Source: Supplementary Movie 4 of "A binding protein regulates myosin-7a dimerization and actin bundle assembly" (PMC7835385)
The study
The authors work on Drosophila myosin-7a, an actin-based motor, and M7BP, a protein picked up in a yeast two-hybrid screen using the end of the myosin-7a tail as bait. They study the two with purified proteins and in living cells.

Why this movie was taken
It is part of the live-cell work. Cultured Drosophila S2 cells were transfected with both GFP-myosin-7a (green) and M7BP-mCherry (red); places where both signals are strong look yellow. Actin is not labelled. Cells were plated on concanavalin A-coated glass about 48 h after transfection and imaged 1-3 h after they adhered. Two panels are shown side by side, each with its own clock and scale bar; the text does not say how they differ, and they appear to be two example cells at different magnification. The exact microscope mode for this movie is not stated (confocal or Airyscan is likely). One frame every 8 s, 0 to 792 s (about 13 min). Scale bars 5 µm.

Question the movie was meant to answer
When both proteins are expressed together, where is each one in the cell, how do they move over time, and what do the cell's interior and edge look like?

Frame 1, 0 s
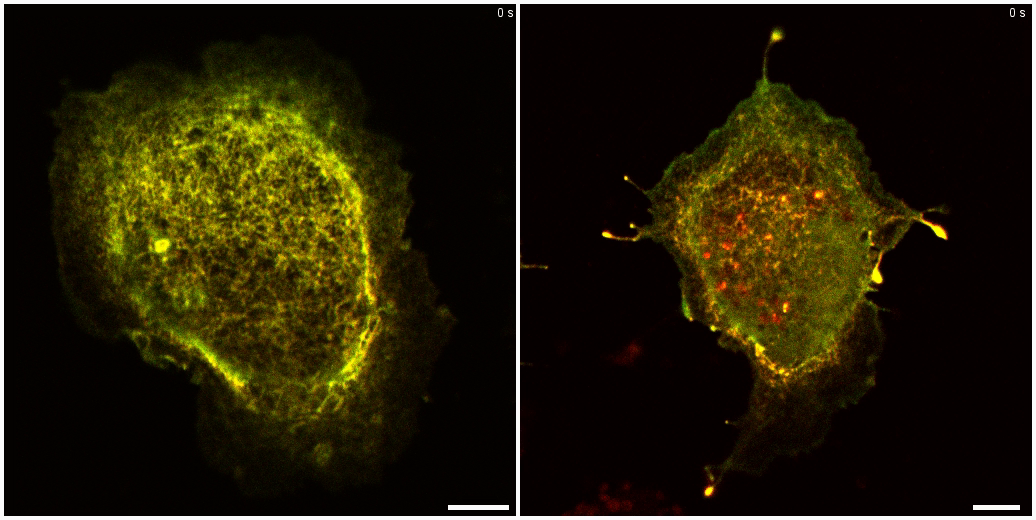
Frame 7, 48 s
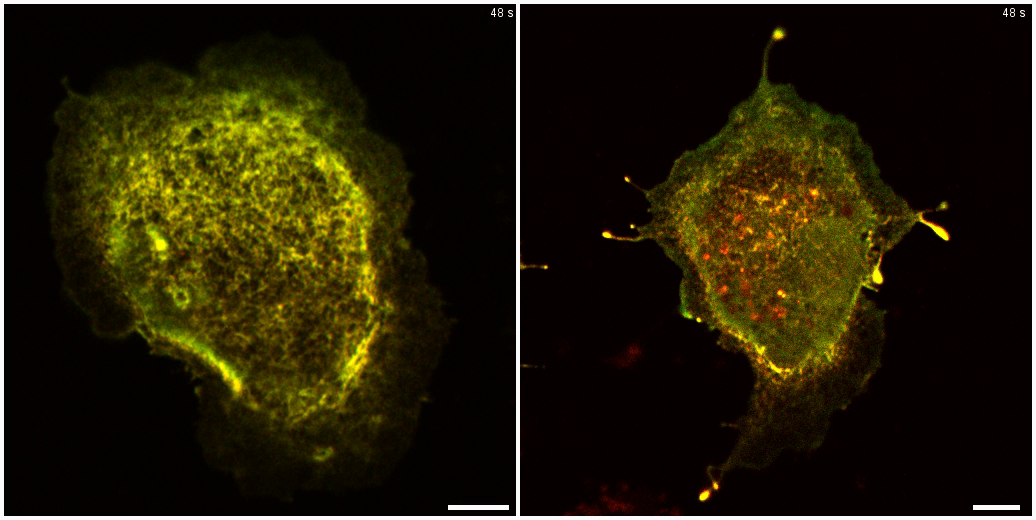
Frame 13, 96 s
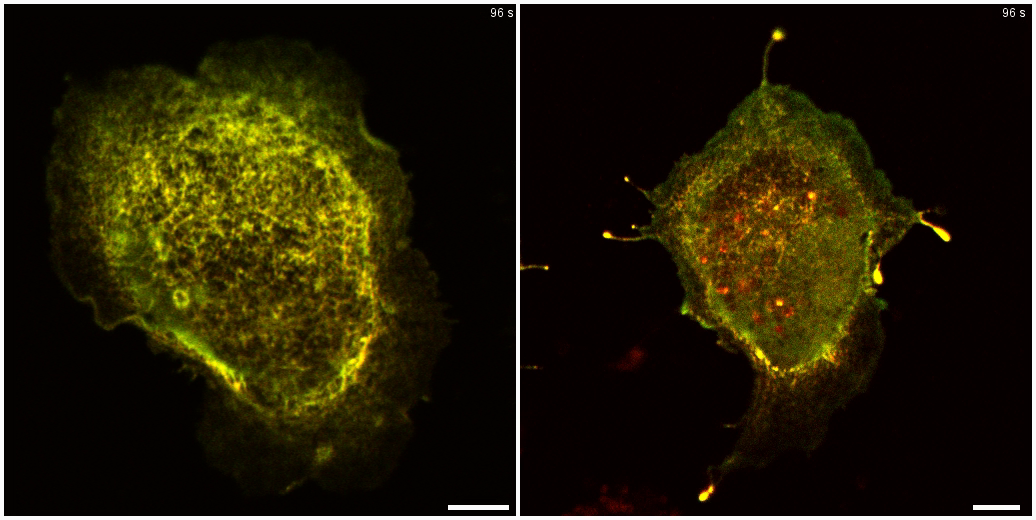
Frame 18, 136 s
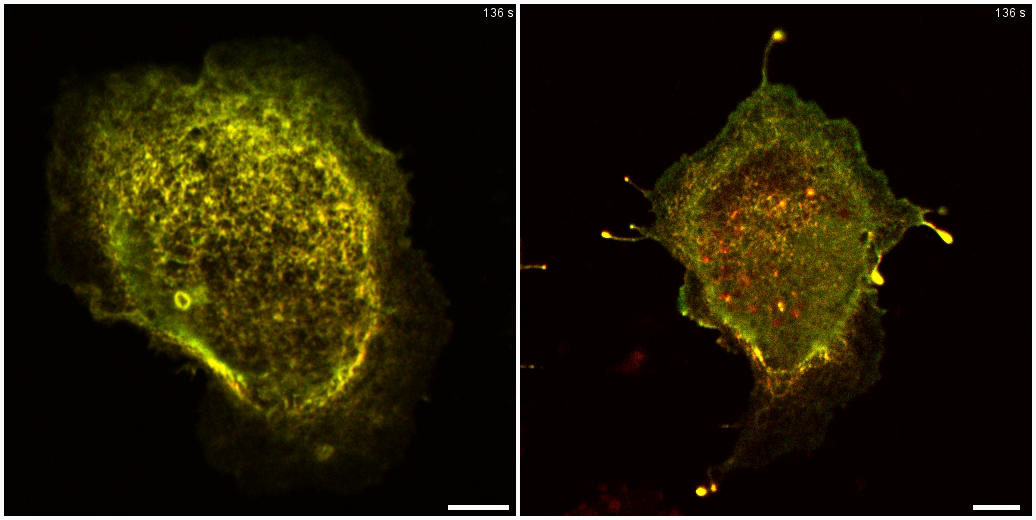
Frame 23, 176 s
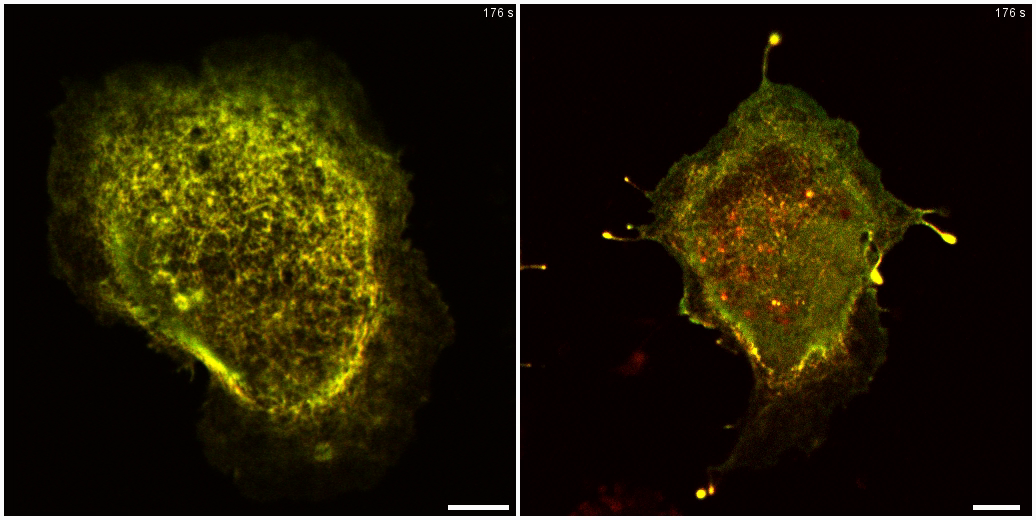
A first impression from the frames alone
Flow and motor speed are so close that their balance could set where the pair accumulates. Lamella features carrying both proteins creep inward at about 11 nm/s while the margin stays put; shaft beads go tipward at about 10-20 nm/s. The published walking speed for the pair is about 8 nm/s (PMC12125552, cited in the notes). A barbed-end motor slower than the flow under it would be swept inward and collect where flow ends, at the band. In a process with slower flow it would reach the tip. This would explain a dim lamella, a bright band and bright tips without different binding partners. If shaft actin also flows inward, the beads would need to move even faster relative to actin than they appear. The velocities are from the frames; the sorting mechanism is inference, and the two regimes are compared in different cells.

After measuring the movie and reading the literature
Motor mostly rides the actin flow inward
In the one cell where actin was also labelled, the visible myosin-7a pattern near the edge moved inward with the actin in all 48 flowing regions measured, lagging it only slightly, so a race between walking speed and flow speed is unlikely to explain why the cell edge is dim; what makes the bright band remains untested.

The deciding experiments, stopping flow or killing the motor, are not available, and actin is unlabelled in this movie. What follows is therefore strong on motion and weak on cause.

The inward motion is real. It appears in 6 of 6 sectors of 2 of 2 cells, in kymographs and by correlation, and disappears when frames are shuffled. It is a gradient: the left cell's best sides fall from 12-13 nm/s at the edge to 1-3 nm/s five to six micrometres in. A few directions barely move. The cell with shafts flows too, so the comparison does not need two cells. Firm tipward motion (11-13 nm/s) was found in 1 of 3 shafts; one was weak and one moved rearward. Hence partly confirmed.

Speed balance predicts that where flow is slower than the motor (7.7 nm/s), the pair should advance and brighten the edge. Movie 5 shows actin and myosin in one cell, with flow no faster than 3.1 nm/s. In 48 of 48 flowing bins the myosin pattern was not moving outward. Against perfect carriage, it lagged actin by a median 0.29 nm/s, and by more than 0.3 in 22 bins. Synthetic walkers are detected when strong but often not when weak, so a walking minority may be hidden. Bleed-through cannot be wholly excluded. In the main movie the slow bottom lobe of the right cell is also dim at its edge.

The supplement adds a still image that bears on this: tail without motor, with M7BP, still forms a bright ring and a dim lamella, whereas a motor dimer without tail lights up tips. That is one cell each, and the tail aggregates, but it suggests that band and tips have different causes.

I conclude that the visible lamellar pool is mostly carried by actin. Slowing flow accompanies the brightening in 4 of 4 left-cell sectors, but in the right cell brightness and speed do not trade off in this way. Slowing flow and preferential binding further in remain unseparated. Walking to tips in shafts is compatible with the paper's Fig. 6E.

The source already reports inward flow, attributes it to retrograde flow, calls filopodial motion an interplay of motility and actin turnover, and plots both motions. That a slow myosin-7 may lose to retrograde flow is in print, and walking against treadmilling is modelled. What is left is a one-cell measurement. Interest is low.

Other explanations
1. Speed balance sets the dim lamella and band: about 8%. For: 7.7 nm/s motor and 8-13 nm/s outer flow in the left cell are comparable; the small lag in 22 of 48 bins allows some walking. Against: 0 of 48 bins outward although flow is always slower than the motor; the right cell's bottom lobe flows at 3-4 nm/s yet its edge is dim; Supplementary Fig. 5B, one still cell, shows motorless tail plus M7BP with a bright ring round the body and a dim lamella, though as aggregates.
2. Binding to bundles or aggregation further in, with new edge actin carrying little motor: about 45% as main cause of the band. For: Fig. 6C legend; the right-cell counter-cases above; Supplementary Fig. 5B; F-tractin flat (132 to 118) while myosin rises 42 to 102 in lower-left Movie 5. Against: not separated from slowing flow by any test here.
3. Cell thickness: about 20% contribution. Against: right-side band brighter than the next bin inward (248 and 212).
4. Drift, aliasing or bleed-through: under 5% for the main-movie drift. For Movie 5, some bleed-through cannot be excluded; 11-23% of bright spots in one channel lack a partner in the other and pixel correlation is 0.3-0.45.
5. Balance only at shaft tips (motor outruns slow shaft actin): plausible, about 60%, and the part of the finding that survives; Fig. 6E shows one shaft with stable actin and tipward myosin. I did not reproduce it by correlation in the one Movie 5 shaft measured.

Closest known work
PMC7835385 (source, opened): reports inward flow and tipward walking and their causes; nearest of all. Left over: the speed-depth profile and the actin-myosin speed comparison (n = 1 cell).
PMC10801316 (opened at keywords): a MYO7A chimera predicted at 2.7 nm/s "may be unable to walk faster than actin retrograde flow and tip localize"; same idea, COS7 filopodial tips, no lamellar band.
PMC12125552 (opened at keywords): DdMyo7, about 40 nm/s, "may not be sufficient to overcome retrograde flow"; quotes fly myosin-7a speed from the source.
PMC4558574 (opened at keywords): model with walkers at v_w - v_b and stalled motors carried back at the treadmilling speed, for myosin-XV in filopodia; the stalled state resembles the Movie 5 lamella.
PMC5077179 (opened; keywords not matched). PMC11527427 (abstract only).

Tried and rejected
Drift, repeated frames and bleaching. Frame shuffling abolishes coherent flow. Other right-panel shafts were too faint or mobile. Movie 5 lower-left filopodium: tipward streaks visible but correlation gave myosin about +0.4 to -1.1 and actin -1.9 to -3.0 nm/s, so no walking control from it; synthetic spots used instead. Right-cell output of a check was truncated; a check used. No usable published S2 flow speed found. Claims dropped after checking: that myosin moves "almost exactly" with actin (a check shows a small lag), and that slowing flow alone makes the band (right-cell counter-cases).
Tests that could not be run: motor-dead, blebbistatin or CK-666, actin label in the main-movie cells, single-molecule tracking in the lamella.

